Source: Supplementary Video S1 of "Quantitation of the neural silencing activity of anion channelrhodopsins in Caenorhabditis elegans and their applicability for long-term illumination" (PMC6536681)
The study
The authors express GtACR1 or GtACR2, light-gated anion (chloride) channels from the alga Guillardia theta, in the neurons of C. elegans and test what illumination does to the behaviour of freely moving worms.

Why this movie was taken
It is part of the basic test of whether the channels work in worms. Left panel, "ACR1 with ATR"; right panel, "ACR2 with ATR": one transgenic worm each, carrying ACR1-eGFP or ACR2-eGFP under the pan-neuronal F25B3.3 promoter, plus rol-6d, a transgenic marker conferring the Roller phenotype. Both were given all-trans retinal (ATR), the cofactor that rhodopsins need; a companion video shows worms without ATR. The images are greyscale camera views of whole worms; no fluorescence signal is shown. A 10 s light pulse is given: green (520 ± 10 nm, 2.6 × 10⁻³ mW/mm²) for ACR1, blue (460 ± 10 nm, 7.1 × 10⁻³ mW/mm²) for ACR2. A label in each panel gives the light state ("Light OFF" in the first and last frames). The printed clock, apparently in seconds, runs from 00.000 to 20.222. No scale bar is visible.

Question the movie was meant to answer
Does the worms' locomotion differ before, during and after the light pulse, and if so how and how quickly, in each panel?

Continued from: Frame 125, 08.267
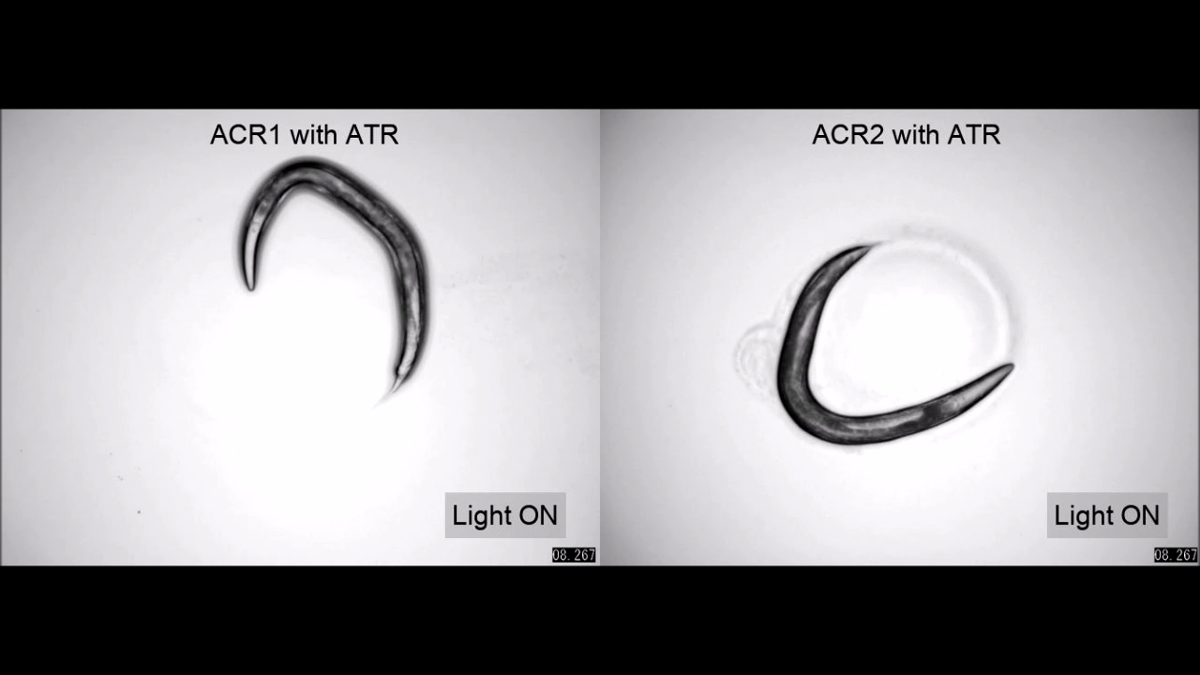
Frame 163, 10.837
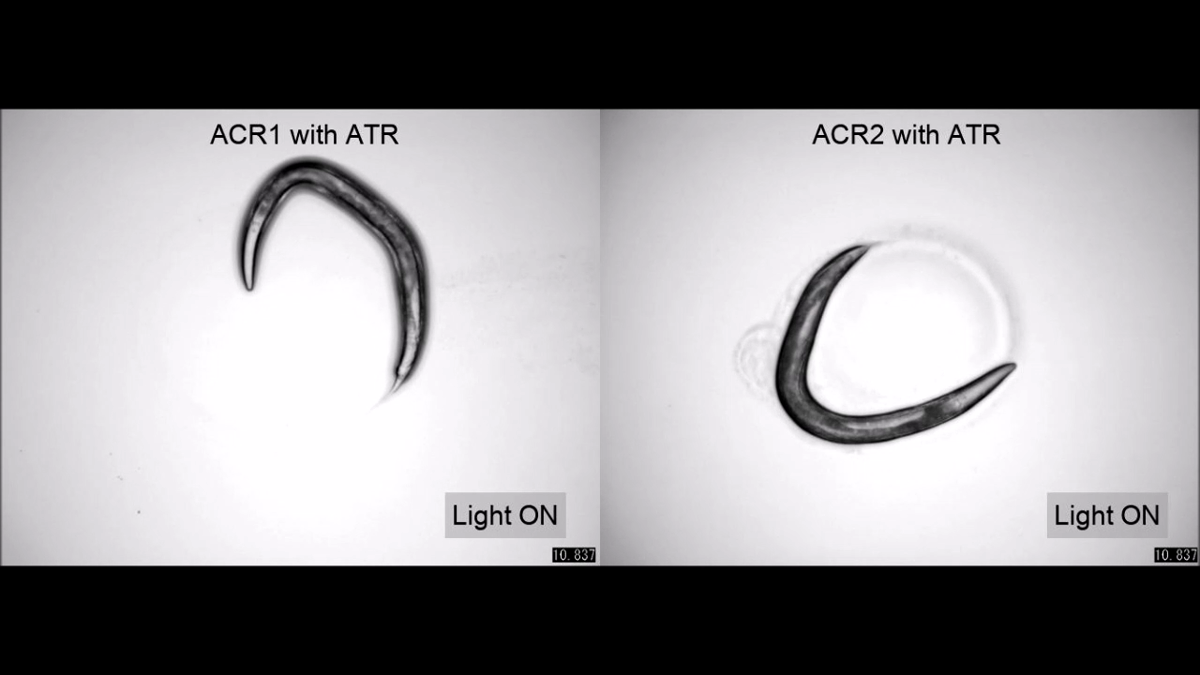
Both nervous systems stay silenced, and neither worm starts a head swing or passes a bend along its body. Since movement stopped near 6.5 s, about 4.3 s have passed, enough for nearly six ACR1 cycles or five ACR2 body bends at their pre-pulse rates. The block therefore outlasts any ordinary pause, and neither circuit shows signs of adapting or escaping while the light is on.

The chloride conductance probably remains high enough to outweigh excitation. In other cells GtACR currents desensitise only partly under continuous light, which would fit such a lasting effect. Both bodies keep their extra length, so muscle has not regained its crawling tone. The ACR2 worm still settles very slowly: its posterior bend opens by about 5° while its mid-body bend tightens by a similar amount, without any travelling wave. The bodies are probably approaching a balance of cuticle elasticity, Roller twist and surface drag. Steady residual muscle tone could also hold these curves; stillness alone cannot distinguish it from full relaxation. Recovery after light-off will test whether the silencing is reversible.

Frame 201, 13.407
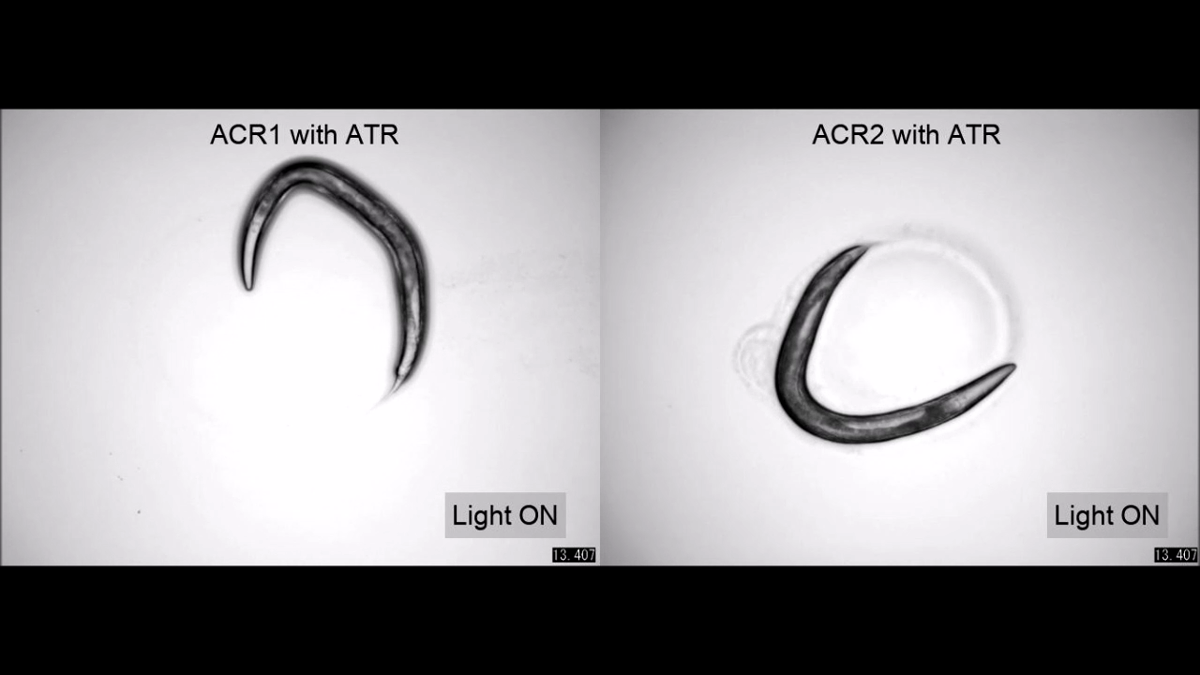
Neither worm visibly changes, so silencing now holds for nearly 8 s of light and nearly 7 s of stillness, time for about nine ACR1 cycles or nearly eight ACR2 body bends at their earlier rates. Head, mid-body and tail all keep their positions, without even a brief twitch. The head and nerve-cord circuits therefore both stay without effective output, as expected if the pan-neuronal channels act on both, although stillness cannot show which neurons are essential to the block.

The ACR2 worm's settling has slowed to a degree or two, and both bodies remain lengthened, which supports the idea that posture is close to mechanical balance with muscle still largely relaxed. Chloride conductance has probably not faded enough for excitation to break through, and any chloride accumulating in the neurons has not visibly turned inhibition into excitation. Lasting injury would look the same here, so only movement after light-off can show that the circuits remain intact.

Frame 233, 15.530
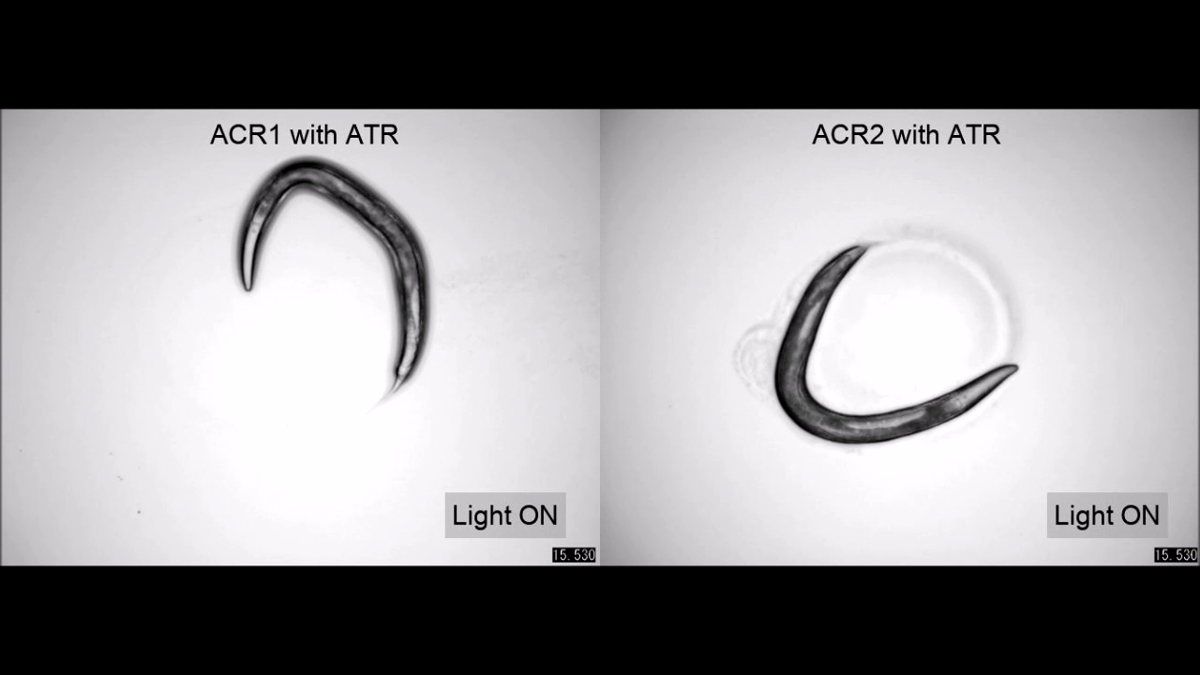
Both nervous systems stay silenced to the end of the pulse: the light has been on for about 10 s, and neither worm has made a head swing or passed a bend along its body for roughly 9 s, time for about twelve ACR1 cycles or ten ACR2 body bends. Bends in the ACR1 worm's body and the ACR2 worm's main arch stay in place and both bodies remain lengthened, so excitation has still not regained control of the muscles.

The ACR2 worm's nose may tilt very slightly outward by the last frame, but the shift of a degree or two barely exceeds the variation between frames. It could be residual settling or the first weak muscle pull as the pulse ends, and only continued movement would separate these.

Recovery should now depend on how fast the channels close and the neurons regain excitability. GtACR channels are known to need tens to hundreds of milliseconds to close (PMC6051594), so a delay of seconds would point to circuit restart or lingering chloride rather than channel closure.

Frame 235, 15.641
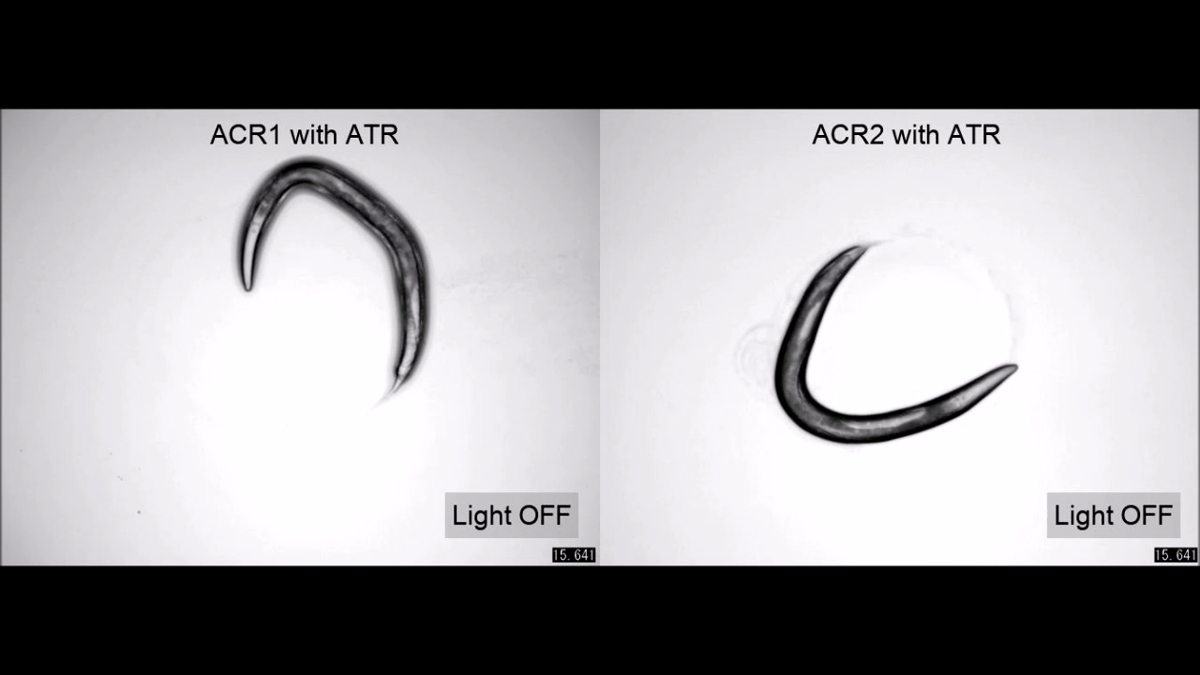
The light is only now going off, and neither motor circuit has restarted. The illumination has returned to its dark-period level for the ACR2 worm but not yet for the ACR1 worm, which may still be receiving the last of its pulse although its label already reads off. The ACR1 worm keeps its head and body curves, and the ACR2 worm's nose stays where it was. The fading of the pale ring beside the ACR2 worm comes with the illumination change, not with movement.

Many GtACR2 channels may already have closed. Even with the channels shut, neurons must depolarize, release acetylcholine and rebuild a coordinated rhythm before muscle tension can bend the body. Because 0.1 s is only a small part of either worm's normal cycle, this stillness cannot yet separate slow channel closure from slow circuit restart, nor show whether silencing is reversible.

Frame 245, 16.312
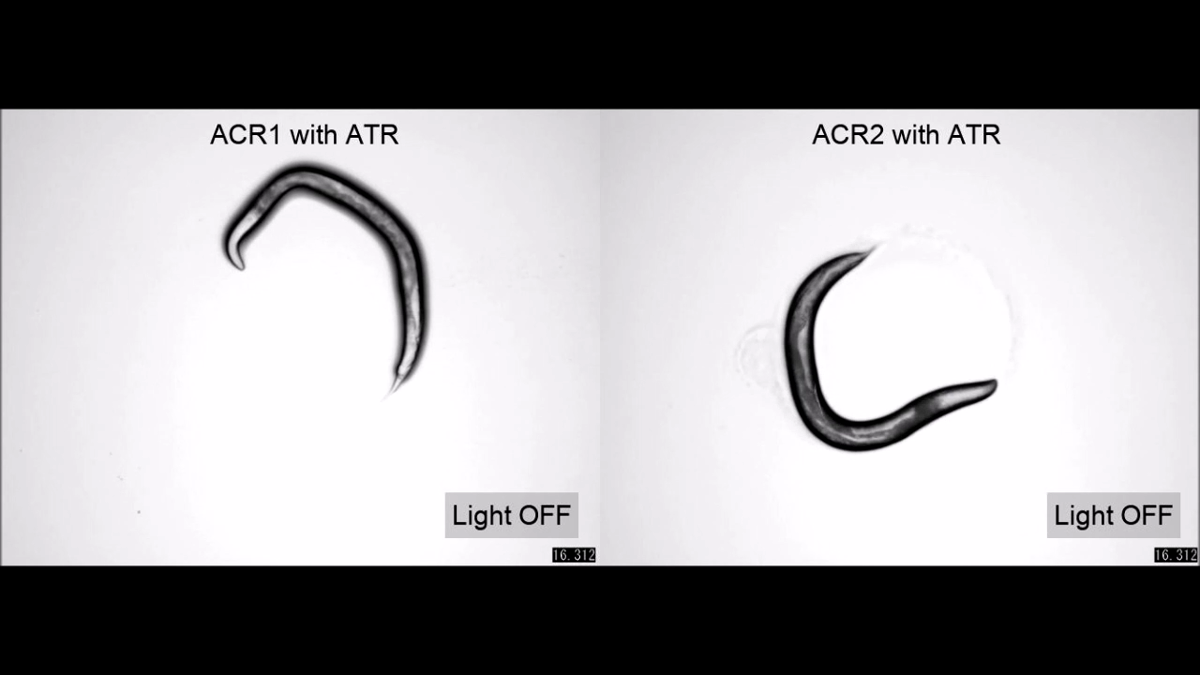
Both nervous systems regain control of muscle within about 0.2 to 0.3 s of light-off, so the silencing is reversible and neither lasting injury nor a seconds-long circuit restart explains it. The ACR2 worm's nose begins tilting inward by 15.75 s, curls strongly by 15.87 s, then reopens and swings outward by 16.3 s. The ACR1 worm hooks its nose by 15.87 s, swings it outward by 16.1 s and hooks it again by 16.3 s. Muscles on alternating sides are therefore being driven, which passive recoil would not produce.

Heads bend first, but both bodies also lose their extra length within about 0.5 s, as expected if muscle tone returns well beyond the head. The ACR1 worm's mid-body and tail still hold their pose. The ACR2 worm instead slips backward by about 2% of body length from 16.2 s: its main bend jumps headward by about a sixth of the body while a new bend forms nearer the tail. Headward bends are the reverse-crawling pattern, which needs A-type motor neurons (PMC5780042), so the cord probably restarts without waiting for a wave from the head. Larval zebrafish expressing GtACRs also move more at light-off (PMC5670698), so rebound excitation is a plausible cause, though this is a guess.

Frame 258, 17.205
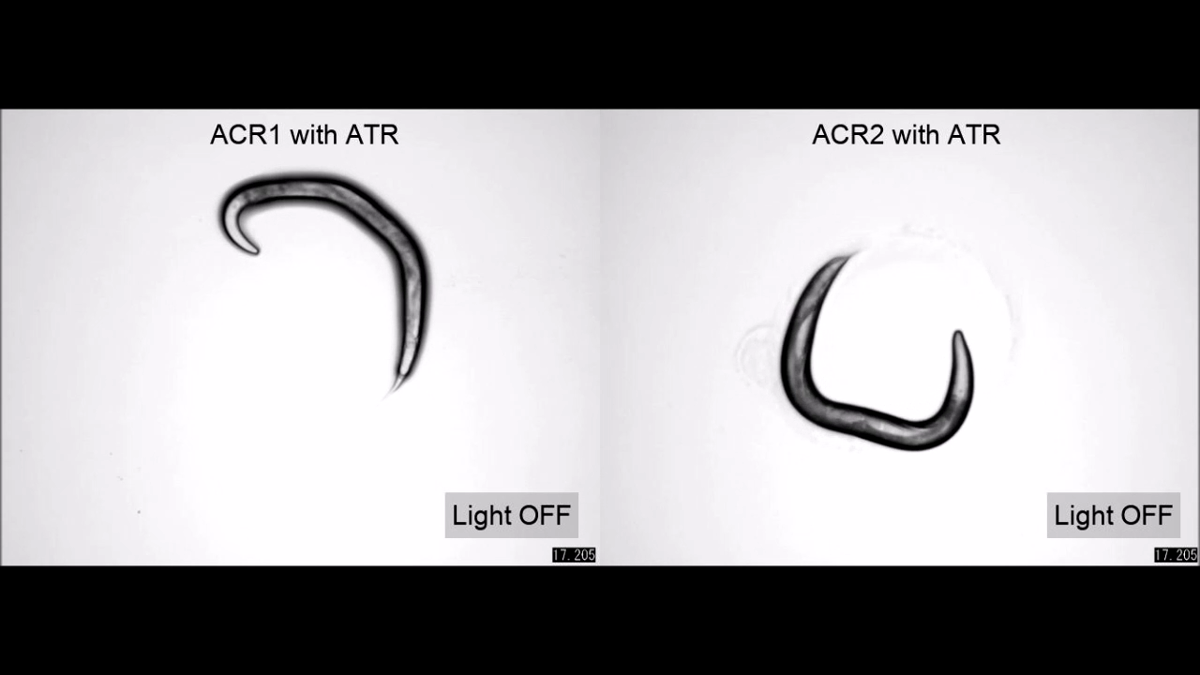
Both nervous systems are extending recovery from the head to the body, with the ACR2 worm further along. Its backward slip ends by about 16.5 s. Its head, curling inward from about 16.4 s, tightens until 16.9 s, then straightens by 17.1 s while that bend moves into the region behind the pharynx and deepens. The middle of the body straightens and then curves slightly the opposite way, as the older bend near the tail shifts rearward and flattens and the tail is drawn forward by about 5% of body length. The nerve-cord circuit is therefore passing forward waves again within about 1.5 s of light-off, probably through B-type neurons sensing the bend ahead. Strong head curls at 15.9 and 16.9 s are close to the pre-pulse body cycle of 0.9 s, so any rebound excitation has not obviously sped up the head rhythm.

The ACR1 worm opens its nose and now makes its own brief backward slip: between 16.4 and 16.7 s both body bends shift headward by about 6 or 7% of body length and the tail backs up slightly. Only then do its bends turn tailward again. It hooks its nose by 16.8 s and holds it until about 17.1 s, with no net advance. Backward motion thus precedes forward crawling in both worms. Slower GtACR1 closure could contribute to the lag, but one worm per channel cannot establish that.

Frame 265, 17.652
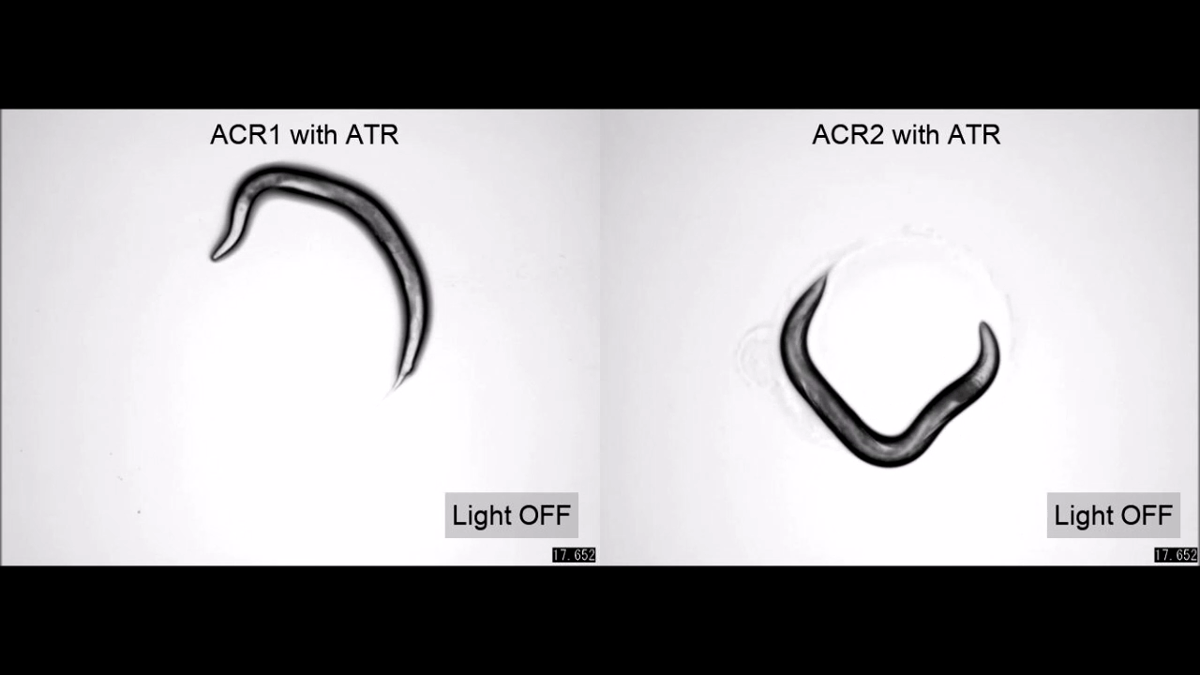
About 2 s after light-off, the ACR2 worm's motor circuit is again running continuous body waves and crawling fast, while the ACR1 worm is pushing its first restored bends through mid-body. The ACR2 worm swings its head outward by 17.4 s, about 1.1 s after the swing at 16.3 s, then curls its nose inward by 17.65 s. Its deep anterior bend moves toward mid-body, the small reverse curve ahead of it straightens, and the posterior bend shifts tailward. Its tail advances by about 7% of body length in under half a second, and the body moves at about 13% of its length per second against an average of 8% before light. The circuit is therefore briefly more vigorous than at baseline, which would fit rebound excitation or an escape-like response; the movie cannot separate them.

The ACR1 worm keeps its hook until about 17.3 s, then swings its nose fully outward by 17.65 s. The bend it leaves behind the head tightens, and the angular mid-body smooths into a continuous arc, as expected if B-type neurons are following the anterior bend. It advances more slowly than before light and its swings are still unevenly spaced, so its rhythm has probably not fully recovered.

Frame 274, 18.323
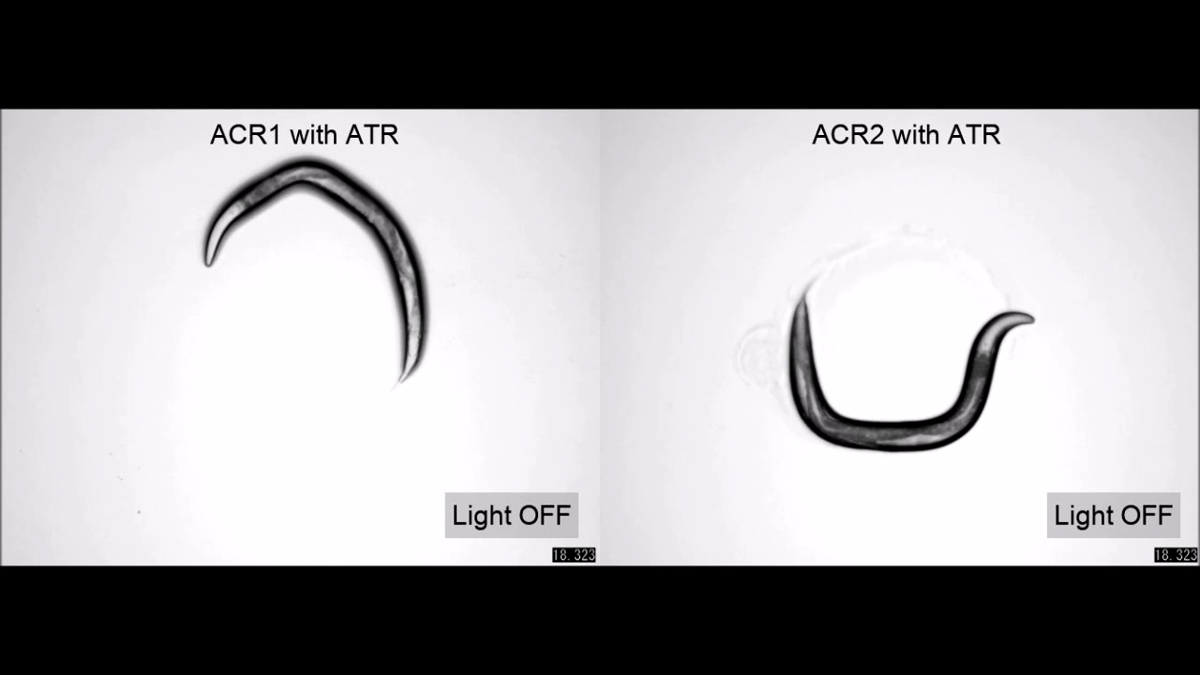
Both motor circuits are now passing bends into the posterior body, about 2.7 s after light-off, so recovery has spread well beyond the head. The ACR2 worm straightens its head by 17.9 s and swings it strongly outward by 18.3 s, while the bend behind its pharynx moves rearward. Its deep mid-body bend runs into the posterior half and the older tail bend flattens. Outward swings near 16.3, 17.4 and 18.3 s indicate a cycle of about 1 s, close to the body rhythm before light, but the worm still crawls about half again as fast as it did then, advancing its tail by another 7% of body length.

The ACR1 worm curls its nose inward by 18.0 s, flicks it outward by 18.1 s and is curling inward again by 18.3 s. Its anterior bend travels toward mid-body and sharpens, while a second bend forms ahead of it and shifts toward the tail. B-type neurons are thus probably relaying successive bends again. The two outward swings, only about 0.45 s apart, are quicker than its baseline cycle of about 0.75 s, but one short interval cannot distinguish rebound excitation from irregular head control. Its tail advances only 1 to 2% of body length, roughly half its pre-pulse pace, so propulsion still lags behind the returning waves.

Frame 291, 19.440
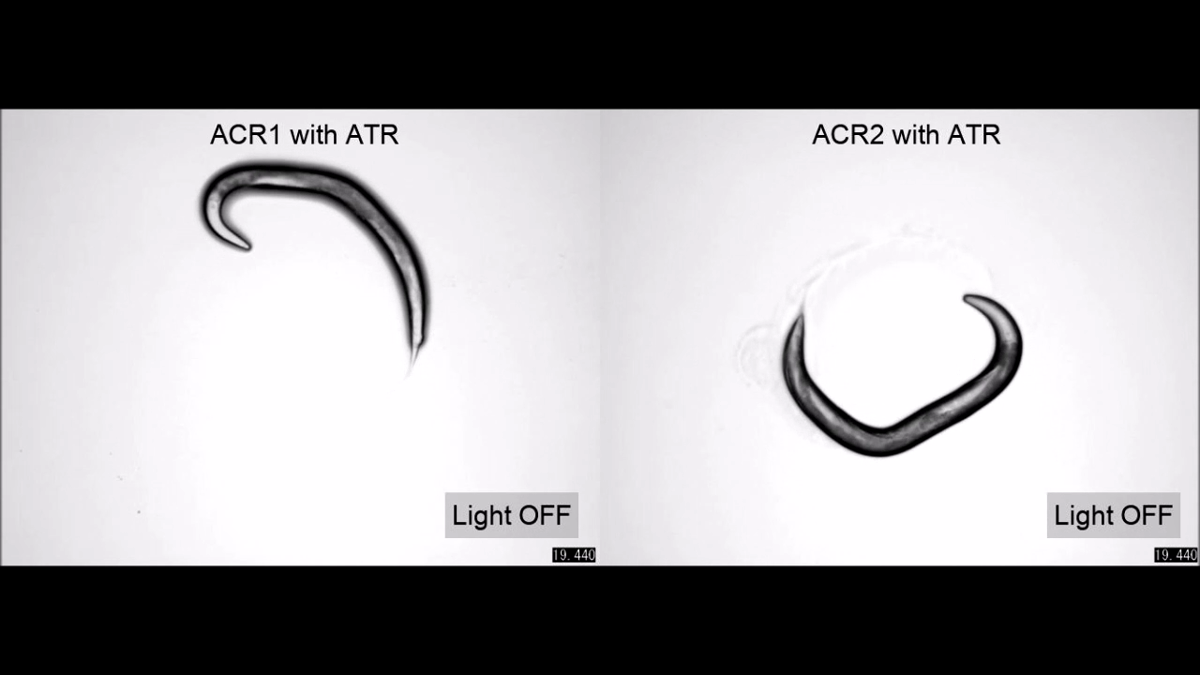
Nearly 4 s after light-off, both motor circuits are running repeated head-to-tail waves. The ACR1 worm deepens the inward bend begun near 18.3 s, then straightens its head by 18.9 s without a full outward swing, as it also did before the light. A new nose curl starts at 19.0 s and becomes a tight hook by 19.4 s. The roughly 0.7 s between curl onsets matches baseline, so the earlier 0.45 s interval was probably irregular head control rather than lasting rebound excitation. Its previous bend travels into mid-body and broadens, and its tail advances by about 6% of body length, so crawling is back to at least its pre-pulse pace.

The ACR2 worm holds its head outward until about 18.7 s, then flips it inward within about 0.2 s. During the flip its forward wave stalls, its bends shift slightly headward and the body slips back by about 2% of its length: a brief interruption, perhaps a hesitation or reversal command, or simply recoil from the large head swing. By 19.0 s the waves run tailward again; the new head bend deepens behind the pharynx as the one ahead passes mid-body. The net tail advance is still about 4% of body length.

